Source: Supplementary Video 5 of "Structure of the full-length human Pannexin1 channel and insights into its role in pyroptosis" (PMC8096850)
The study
The authors determine the structure of full-length human PANX1, a large-pore membrane channel, by cryo-EM and simulation. They also alter PANX1 in macrophages derived from the human THP-1 monocyte line (differentiated with PMA) and follow the cells after immune stimuli.

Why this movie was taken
It belongs to a live-imaging set comparing macrophages carrying a scrambled control shRNA (Movies 1-3) with those carrying one of two PANX1 shRNAs (4-6 and 7-9). This one is from the PANX1 shRNA-1 group. The cells were given opsonised pHrodo red E. coli bioparticles. Grey is phase contrast; red is the pHrodo signal, a dye that brightens in acidic surroundings, such as compartments holding engulfed particles. Single panel, IncuCyte S3, 10x objective, no scale bar. Imaging began 10 h after phagocytosis, with one image an hour for about 3 days; the printed clock runs from 0 to 2 d 23 h 30 min. It is unclear whether R848 was also added.

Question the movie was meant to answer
What happens to PANX1-knockdown macrophages over about three days after taking up E. coli bioparticles?

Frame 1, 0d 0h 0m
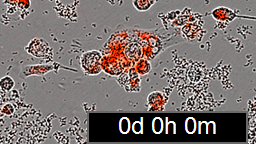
These are PMA-differentiated human THP-1 macrophages in which an shRNA lowers PANX1. Macrophages normally bind opsonised bacteria through Fc and complement receptors, wrap membrane around them and fuse the resulting phagosomes with lysosomes. The V-ATPase pumps in protons, so pHrodo reports cargo in acidic compartments, though not how far it has been digested. PANX1 forms a heptameric large-pore channel in the plasma membrane. In other work it releases ATP and other metabolites, and caspase cleavage opens it during apoptosis, linking it to inflammatory signalling and cell death. The movie asks how macrophages with less of this channel fare while carrying a bacterial load; the control-shRNA movies are needed to assign any effect to PANX1.

Ten hours after phagocytosis, uptake and acidification are well established. A central group of closely packed macrophages holds strong pHrodo signal around paler, rounded regions that may be nuclei or vacuoles, and a thin spread margin shows it is still attached. Whether these cells are merely touching or have fused is unclear. Load varies between neighbours: some round cells are only weakly labelled, while two elongated cells with long, thin processes also carry cargo. The granular clumps between cells lack signal, so they are probably uningested bioparticles at neutral pH, perhaps mixed with cell debris.

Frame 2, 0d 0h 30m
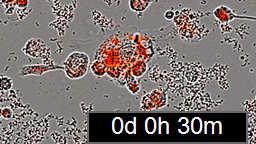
The loaded macrophages remain motile, and their contacts are changeable. A large, weakly labelled round cell has parted from the central group and now sits against the process of the elongated cell. If it is the same cell, as its size, light load and position suggest, it was only touching its neighbours; this settles the earlier fusion question for that cell, but not for the tightly packed core. Its rounded outline suggests weak adhesion, so it may have drifted or been pulled as well as crawled.

The core stays together while its outline changes, with labelled lobes repositioned along its edge. Just below it, a loaded cell has gone from round to broader and irregular, probably through actomyosin remodelling of its cortex. pHrodo remains bright in the same kinds of cells, so cargo is still in acidic compartments, with no clear gain or loss. The unlabelled clumps have shifted, through cell traction or drift, but none is clearly engulfed. No cell visibly lyses.

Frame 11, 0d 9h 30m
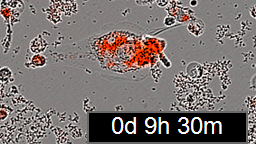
The core now looks less like many packed macrophages than like one very large, flat cell, possibly multinucleate, with smaller loaded cells on its edge: a shared thin lamella surrounds it, and a pale round region, probably a nucleus, persists inside. The rounded satellites gather along one side over the first five hours, then form a dense, strongly pHrodo-positive mass at one end whose internal boundaries are hard to see. Fusion, engulfment of neighbours or simple overlap could each explain this.

The loaded cell below elongates, detaches and crawls around the mass over several hours; it has probably rejoined it by 9 h 30 min, leaving the short rod as its tail. The large cell's lamella meanwhile reaches toward the neighbours opposite, then partly withdraws, leaving particles along its path, so its cytoskeleton is still working. Bright pHrodo shows cargo remains acidified 19 h after phagocytosis. The large weakly labelled cell presses against the elongated cell, which shortens and rounds up around its cargo, and the two part by 4 h 30 min. If tracked correctly, the large cell then moves intact about the group's outskirts until 7 h 30 min and is out of view an hour later, so it was still motile when last seen.

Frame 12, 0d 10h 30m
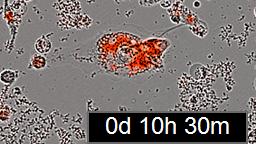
The dense, loaded mass at one end of the giant cell is respreading. The short rod is gone, which fits the earlier reading of it as a trailing tail, now probably retracted by actomyosin as its adhesions released, though it could also have detached. The mass has flattened into an angular shape with a pointed tip, and its pHrodo-bright cargo has spread over a wider area.

A pale oval, perhaps a nucleus, now shows near that tip, and a notch separates the mass from the giant cell's rounded body. This favours at least one distinct cell lying against or over the giant cell and weakens simple engulfment, but recent or partial fusion remains possible.

The unlabelled clump that hung beneath the mass has probably been drawn against its edge, leaving a few particles behind. It gains no clear pHrodo signal, so ingestion is unproven. The thin process toward the upper neighbour persists, and neither main body visibly lyses.

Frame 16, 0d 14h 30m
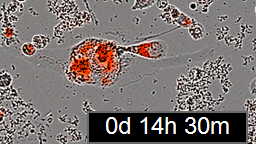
A loaded macrophage is pulling away from the giant cell, so at least part of the end mass was a separate cell, and its respreading was probably the start of departure. It becomes a teardrop with a pale, probably nuclear region at its outer end and its own pHrodo-bright cargo behind, while its link to the giant cell thins to a narrow neck. Persistent adhesion or a membrane tether could explain the neck; a cytoplasmic bridge cannot be excluded.

The giant cell keeps two acidified cargo pools around a central pale region, perhaps its nuclear area. Its body shifts away from the departing cell, leaving fine streaks that resemble retraction fibres, yet a very thin lamella reaches far beyond its earlier edge on that side, so adhesion and protrusion still work.

Another loaded process projects from the giant cell at 12 h 30 min and is gone an hour later, as loaded cells appear above and below. Hourly sampling cannot establish which, if either, it became. Neither main cell visibly lyses.

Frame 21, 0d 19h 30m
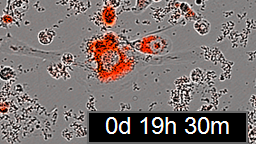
The giant macrophage draws its cargo into a collar around a granular pale core, probably its nuclear area or a cluster of nuclei. Microtubule-based transport could gather phagolysosomes this way, though overlapping cells may add to it. A faint, broad lamella and long thin arms on opposite sides show it remains well anchored.

The teardrop cell's departure stalls. Its neck is longest around 15 h 30 min, then shortens as the cell fills out and cargo surrounds its pale centre. "Pulling away" was therefore premature: the link holds, through adhesion, a tether or possibly cytoplasmic continuity.

A loaded lobe joins the giant cell's upper edge by 15 h 30 min, shifts along it and stays there with a rounded outline. It is probably a small loaded cell perched on the giant rather than merging into it. A second loaded cell comes in from above by 18 h 30 min, while the lobe is still in place, so it is not the lobe leaving.

One small round cell loses most of its pHrodo signal from 16 h 30 min while keeping its outline, if tracked correctly. Phagosome deacidification, cargo release or early death could explain this; no rupture is visible.

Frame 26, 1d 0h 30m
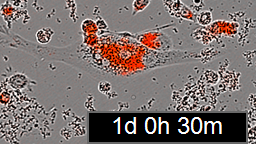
The giant macrophage begins to form vacuoles as it respreads into a broad, two-armed shape. Round, unlabelled vacuoles stand out along one flank by about 21 h 30 min, and rows of small phase-bright vesicles edge its body by 1 d 0 h 30 min. Its pale core is sharply rimmed at 21 h 30 min, then a second pale oval appears beside it. Within two more hours the collar opens and cargo covers much of the centre. This speed makes a large vacuole, or an overlapping cell, as plausible as the nuclear area I favoured earlier. Granular cytoplasm without pHrodo signal fills the base of one arm, while both arms widen with firm edges, as expected if actin-driven spreading flattens the cell and redistributes its phagolysosomes.

The loaded cell above crawls past the teardrop cell and beyond its neighbours, keeping its acidified cargo. The teardrop cell stays put, its neck hidden as the giant cell spreads against it. Two stacked loaded cells and an unlabelled round one sit on the opposite shoulder.

A small round cell with clumped particles is apparently drawn to the giant cell's edge, then left outside below it: contact without engulfment, if tracked correctly.

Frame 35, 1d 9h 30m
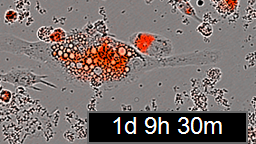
The giant macrophage is becoming heavily vacuolated. The small phase-bright vesicles along its margin multiply, enlarge and spread through its body over about eight hours. Many carry a paler pHrodo signal, fitting phagolysosomes that fuse, swell and dilute their cargo; macropinosomes or lipid droplets overlying labelled cargo could look similar. PANX1 loss is not shown to be the cause. Its arms remain spread, so this is not rupture, though it may be stress.

A pale oval with internal structure becomes clear at the base of one arm from about 1 d 3 h 30 min and stays there. It is a better nucleus candidate than the changeable core, probably pushed aside by vacuoles.

The teardrop cell overlaps the giant cell again, then separates across a distinct border with its cargo intact, weakening the case for cytoplasmic continuity. One loaded shoulder cell moves along the edge to an unlabelled round cell. The other crosses onto the giant: it is still rounded and rimmed at 1 d 7 h 30 min, then becomes a compact dense patch among the vacuoles. Overlap fits this compactness best, though engulfment without mixing is possible.

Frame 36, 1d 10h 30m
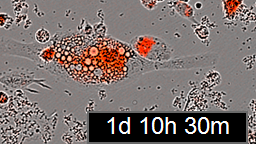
The giant macrophage stays vacuolated but spread, with both arms extended and no visible rupture, so it is tolerating the vacuoles for now. The vacuoles rearrange within the hour: one in the middle looks larger and rounder while a large one near the teardrop cell looks smaller. Fusion, fluid exchange or movement in depth could each do this. Dense pHrodo signal persists beside the paler vacuoles, so cargo here remains acidified, but its darkest, most compact part lies where the visiting shoulder cell crossed and may belong to that cell.

The other loaded shoulder cell leaves its unlabelled round neighbour, which stays put, and becomes angular against the base of the opposite arm. It has probably crawled and flattened there, and its compact cargo gives no sign of mixing with the giant cell's.

The proposed nucleus loses its clear outline among fine streaks, so its identity is less secure than I suggested, although cell flattening or focus could hide it. The teardrop cell keeps a distinct border along the arm, again favouring contact over continuity. A particle clump below is left behind uningested as the giant cell's edge separates from it.

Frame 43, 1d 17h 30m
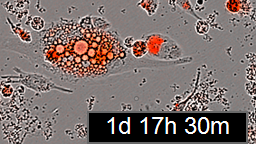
The giant macrophage's vacuoles are coarsening by fusion. Two neighbouring large vacuoles of similar size sit side by side until 1 d 14 h 30 min; an hour later one oval compartment replaces them, with about their summed area, and it rounds up over the next hours with no dividing border. It becomes the central vacuole, about 1.5 times as wide as the largest one at 1 d 10 h 30 min, and keeps a pale pHrodo signal. The arm beside the teardrop cell narrows to a blunt rod and shortens, as expected of actomyosin retraction, but the body stays spread and unruptured.

A compact loaded patch sharpens within the giant's outline, emerges as a round cell by 1 d 12 h 30 min and later docks against the teardrop cell. It is probably the shoulder cell that crossed onto the giant hours earlier, so it had lain over it, or been held inside unfused, and came out intact.

The other shoulder cell probably crawls away on a long trailing tether, then returns by 15 h 30 min and overlaps the giant cell's edge. Fusion is again unproven.

The structured oval at the arm's base reappears and persists, restoring it as the better nucleus candidate.

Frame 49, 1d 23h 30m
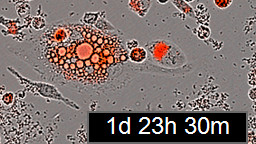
The giant macrophage is holding a swollen vacuolar state rather than sliding into collapse. Most of its large vacuoles keep their relative positions for six hours, while the central one gains about a third in area. Much of that gain comes between 21 h 30 min and 22 h 30 min, when it bulges into the place of an adjacent vacuole that is then gone, so another fusion is probable. The vacuoles retain pale pHrodo signal, so acidification probably continues. Several granular ovals without signal persist between them; they could be nuclei, which would fit a multinucleate cell, but unloaded vacuoles remain possible.

The arm beside the teardrop cell stops retracting: its blunt rod flattens after about 1 d 20 h 30 min into a broad, thin lamella, so the cell can still spread.

The dense patch at the opposite end is gone by 18 h 30 min as a loaded cell appears just outside. This was probably the shoulder cell leaving, which argues against its fusion. It meets another loaded cell, then one of them returns and by 23 h 30 min lies rounded within the giant's outline, its bright rim favouring overlap over mixing. The compact round cell separates from the teardrop cell and settles by the giant's edge.

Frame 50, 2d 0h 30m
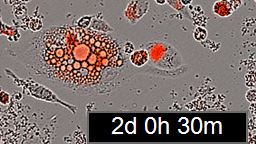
The giant macrophage keeps its vacuolar architecture: the large vacuoles hold their size, relative positions and pale pHrodo signal, so acidified compartments persist without another burst of swelling or rupture. The change is at its borders. The loaded cell that lay rounded within its outline loses its bright rim and becomes an angular, dense patch closer to the central vacuole. Flattening and crawling over the giant cell would explain this; engulfment or fusion is again possible, but the cargo remains compact rather than visibly mixed.

The arm beside the teardrop cell becomes very faint near the giant's body, while its granular far end stays in place. The arm is probably thinning or starting to withdraw at its base, though whether it is still continuous cannot be seen. The compact round cell moves off the giant's edge and docks against the teardrop cell again, so its contacts remain reversible. The unlabelled elongated cell below thickens with a sharper outline, perhaps through cortical contraction.

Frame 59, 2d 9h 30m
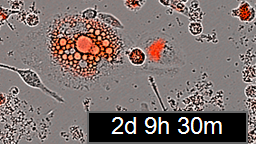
The dense patch in the giant macrophage was a separate loaded cell travelling over it, so the fusion or engulfment I left open at 2d 0h 30m did not happen. The patch reaches the upper edge within an hour, the side facing the compact round cell by 3h 30m, and is outside by 4h 30m with its cargo intact, touching the compact cell. It then crawls off, drawing out a long tail that starts beside the compact cell. By 8h 30m the tail's tip lies clear of that cell but barely moves over the next hour, so it is probably still anchored to the substrate while the cell body, now out of sight, pulls away.

The giant's vacuoles hold their pattern until the central one and its neighbour, separate at 8h 30m, meet with little visible border by 9h 30m. They are probably docking or starting to fuse, though overlap is possible. Pale pHrodo signal persists, and the cell stays intact.

The teardrop cell flattens until its outline is faint, its cargo still bright. The unlabelled elongated cell stretches longer processes, so its earlier contraction was not lasting.

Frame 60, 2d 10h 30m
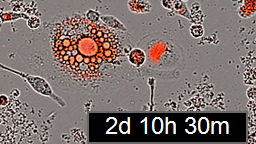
The giant macrophage has probably completed a fusion between two vacuoles: the central one and the neighbour it was docked against are now a single rounded, slightly larger compartment with no dividing border. The loss of that border, with the neighbour gone as a separate body, favours fusion over overlap. Its pale pHrodo signal persists, so the merged compartment is probably still acidic. The surrounding vacuoles largely keep their pattern and the lamella stays spread, so the cell absorbs this merger without visible rupture.

The departed cell's tail swings about its tip, which barely moves and thickens into a knob, strengthening the case that the tip is still anchored. The cell body, out of sight, has probably moved and dragged the tail around.

The unlabelled elongated cell shifts its body toward its lower process, which shortens and broadens, as in actomyosin-driven migration. The teardrop cell remains thinly spread with its cargo bright.

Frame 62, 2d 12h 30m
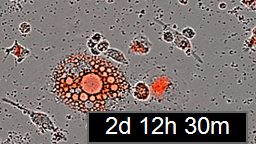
A sudden mechanical disturbance sorts attached from loose material. Between 11h 30m and 12h 30m the view jumps, large clumps break into scattered particles and several round cells change place. The control and other knockdown movies show a similar jump and dispersal at the same hour, so the whole plate was handled, perhaps for a medium change. The clumps were therefore loosely held bioparticles or debris, and their dispersal is not phagocytic clearance. Four small round bodies now sit where one touched the giant's upper edge; they were probably carried together, since division within an hour is unlikely.

The giant, teardrop and compact round cells keep their arrangement, so adhesion holds. The giant's merged central vacuole gains about a quarter in area from 10h 30m, and its pHrodo signal falls by about a quarter within the last hour, while the teardrop cell's cargo stays bright. Swelling that dilutes the cargo fits, perhaps promoted by the change in surroundings; partial loss of acidity is also possible. The giant's outer lamella is now hard to see among the particles, so its retraction is unproven.

The elongated cell, unlabelled until now, shows a single small pHrodo spot, as expected if it has newly acidified an engulfed particle.

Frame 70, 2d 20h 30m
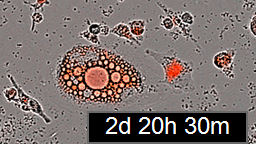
The teardrop cell repolarises without leaving the giant macrophage. Its lamella re-forms and it draws out a knob-tipped process while keeping its compact, pHrodo-bright cargo. A clear gap opens between it and the giant's vacuolated body, which argues against a cytoplasmic bridge, but this mainly restores their spacing: the cargo had drawn nearer by 13h 30m and by 20h 30m lies about as far from the giant's central vacuole as it did a day before. The compact round cell switches to the giant's tip. Another loaded cell appears beneath it at 13h 30m and docks by 15h 30m. Both are gone from view an hour later; no dense cargo appears in the giant, so departure is likelier than engulfment.

The giant's central vacuole gains roughly another quarter in area, nearly all of it by 15h 30m, then holds its size with a paler pHrodo signal, consistent with fluid uptake that reaches a new balance. A faint outer lamella is visible again by 14h 30m, so the cell is still spread. The elongated cell keeps its small pHrodo spot as clumps and round cells gather on it.

Beyond the teardrop cell, an elongated macrophage carrying two round cells loses its continuous outline and becomes beaded between 19h 30m and 20h 30m. This resembles apoptotic fragmentation, though retraction or focus cannot be excluded, and its link to low PANX1 is unproven.

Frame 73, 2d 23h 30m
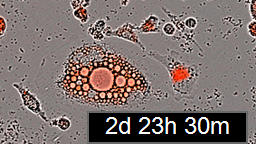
The giant macrophage ends the movie intact and pHrodo-positive, in a slow-changing vacuolated state. Its vacuoles keep their pattern, and any further swelling of the central one is slight; its signal is paler than before the plate was disturbed but steady. The unlabelled granular area along its upper side broadens as small vacuoles beside it rearrange, so local membrane or cytoplasmic remodelling continues. The teardrop cell stays nearly in place with compact, bright cargo, its process now reaching toward the tail of a granular neighbour.

Other macrophages still crawl and exchange partners. The loaded cell beyond the teardrop cell loosens its shape and leaves within two hours, while a round cell leaves the elongated cell and one, possibly the same, docks at its lower tip.

The beaded macrophage never regains a continuous outline and its central pHrodo spot fades, strengthening fragmentation over retraction, perhaps with loss of acidic compartments.

Thus many of these PANX1-knockdown cells keep acidified cargo to about 82 h after phagocytosis. In the three control-shRNA movies the main loaded cell loses its lamella and most of its pHrodo signal within about 16 h of imaging and becomes static debris, so persistence with vacuoles goes with low PANX1 in this set.

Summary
Macrophages enclose opsonised bacteria in phagosomes, which fuse with lysosomes and acidify, brightening pHrodo. At 0 h, 10 h after phagocytosis, these PANX1-knockdown cells already carried acidified cargo in a crowded central group. By 9 h 30 min the core looked like one very large, flat, possibly multinucleate cell with smaller cells on it. A teardrop-shaped cell drew out a narrow link by 14 h 30 min, separated across a clear border by 1 d 9 h 30 min, yet stayed beside the giant to the end. Other loaded cells crawled over the giant and left with compact cargo, so several apparent mergers were only overlap.

Vacuoles appeared in the giant from about 21 h 30 min and filled it by 1 d 9 h 30 min, with paler pHrodo signal. They coarsened in steps: the central one probably fused with neighbours at 1 d 14 h 30 min to 15 h 30 min, near 1 d 22 h and at 2 d 9 h 30 min to 10 h 30 min. Plate handling near 2 d 12 h scattered loose clumps; the central vacuole then swelled and dimmed until about 2 d 15 h 30 min. The giant ended intact; a neighbour probably fragmented after 2 d 19 h 30 min.

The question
Many PANX1-knockdown macrophages stay attached, motile and pHrodo-positive to about 82 h after phagocytosis, and the giant becomes heavily vacuolated without visible rupture (1 d 10 h 30 min, 2 d 9 h 30 min and 2 d 23 h 30 min). The comparison movies make this informative. In all three control-shRNA movies the main loaded cell loses its lamella and most of its pHrodo signal, by about 7 h 30 min, 12 h 30 min and 15 h 30 min, then stays as static debris without filling with vacuoles. A second shRNA-1 movie and one shRNA-2 movie show persisting, vacuolating cells, so an off-target effect of one shRNA is unlikely. Lowering PANX1 therefore goes with survival and vacuolation. Limits remain: one main cell per chosen field, no viability marker or rescue, and uncertainty about R848. Death is not absent, since one macrophage fragments late on, and cargo digestion cannot be judged.

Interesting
1. The giant's largest vacuole grows about 2.4-fold in diameter between 1 d 10 h 30 min and the end, by stepwise fusion and late swelling. In other work lysosomes swell when undigested material accumulates (PMC9559593). I am confident of the vacuolation and fusions, not of the cause; lipid droplets taking up dye are possible. Test with LAMP1, a neutral-lipid stain, dextran uptake, ratiometric pH dyes and PIKfyve activity, and with a controlled medium change, in knockdown, control and PANX1-rescued cells.

2. Low PANX1 may delay death rather than prevent it: apoptotic cells lacking PANX1 sustain ATP production for longer (PMC7556867). Confidence is low. Caspase and ATP reporters with a membrane-integrity dye, over a longer movie, would test this.

3. The giant may be multinucleate, formed by macrophage fusion. Confidence is low: its nuclei are unproven, and several visitors left intact. Nuclear labels and mixed differently labelled cells would separate fusion from overlap or failed division.

4. Loaded cells repeatedly dock, cross the giant and leave. Adhesion or a local attractant could retain them. Confidence is high for contact, low for attraction. Test with randomised-track comparisons, integrin blockade and apyrase.

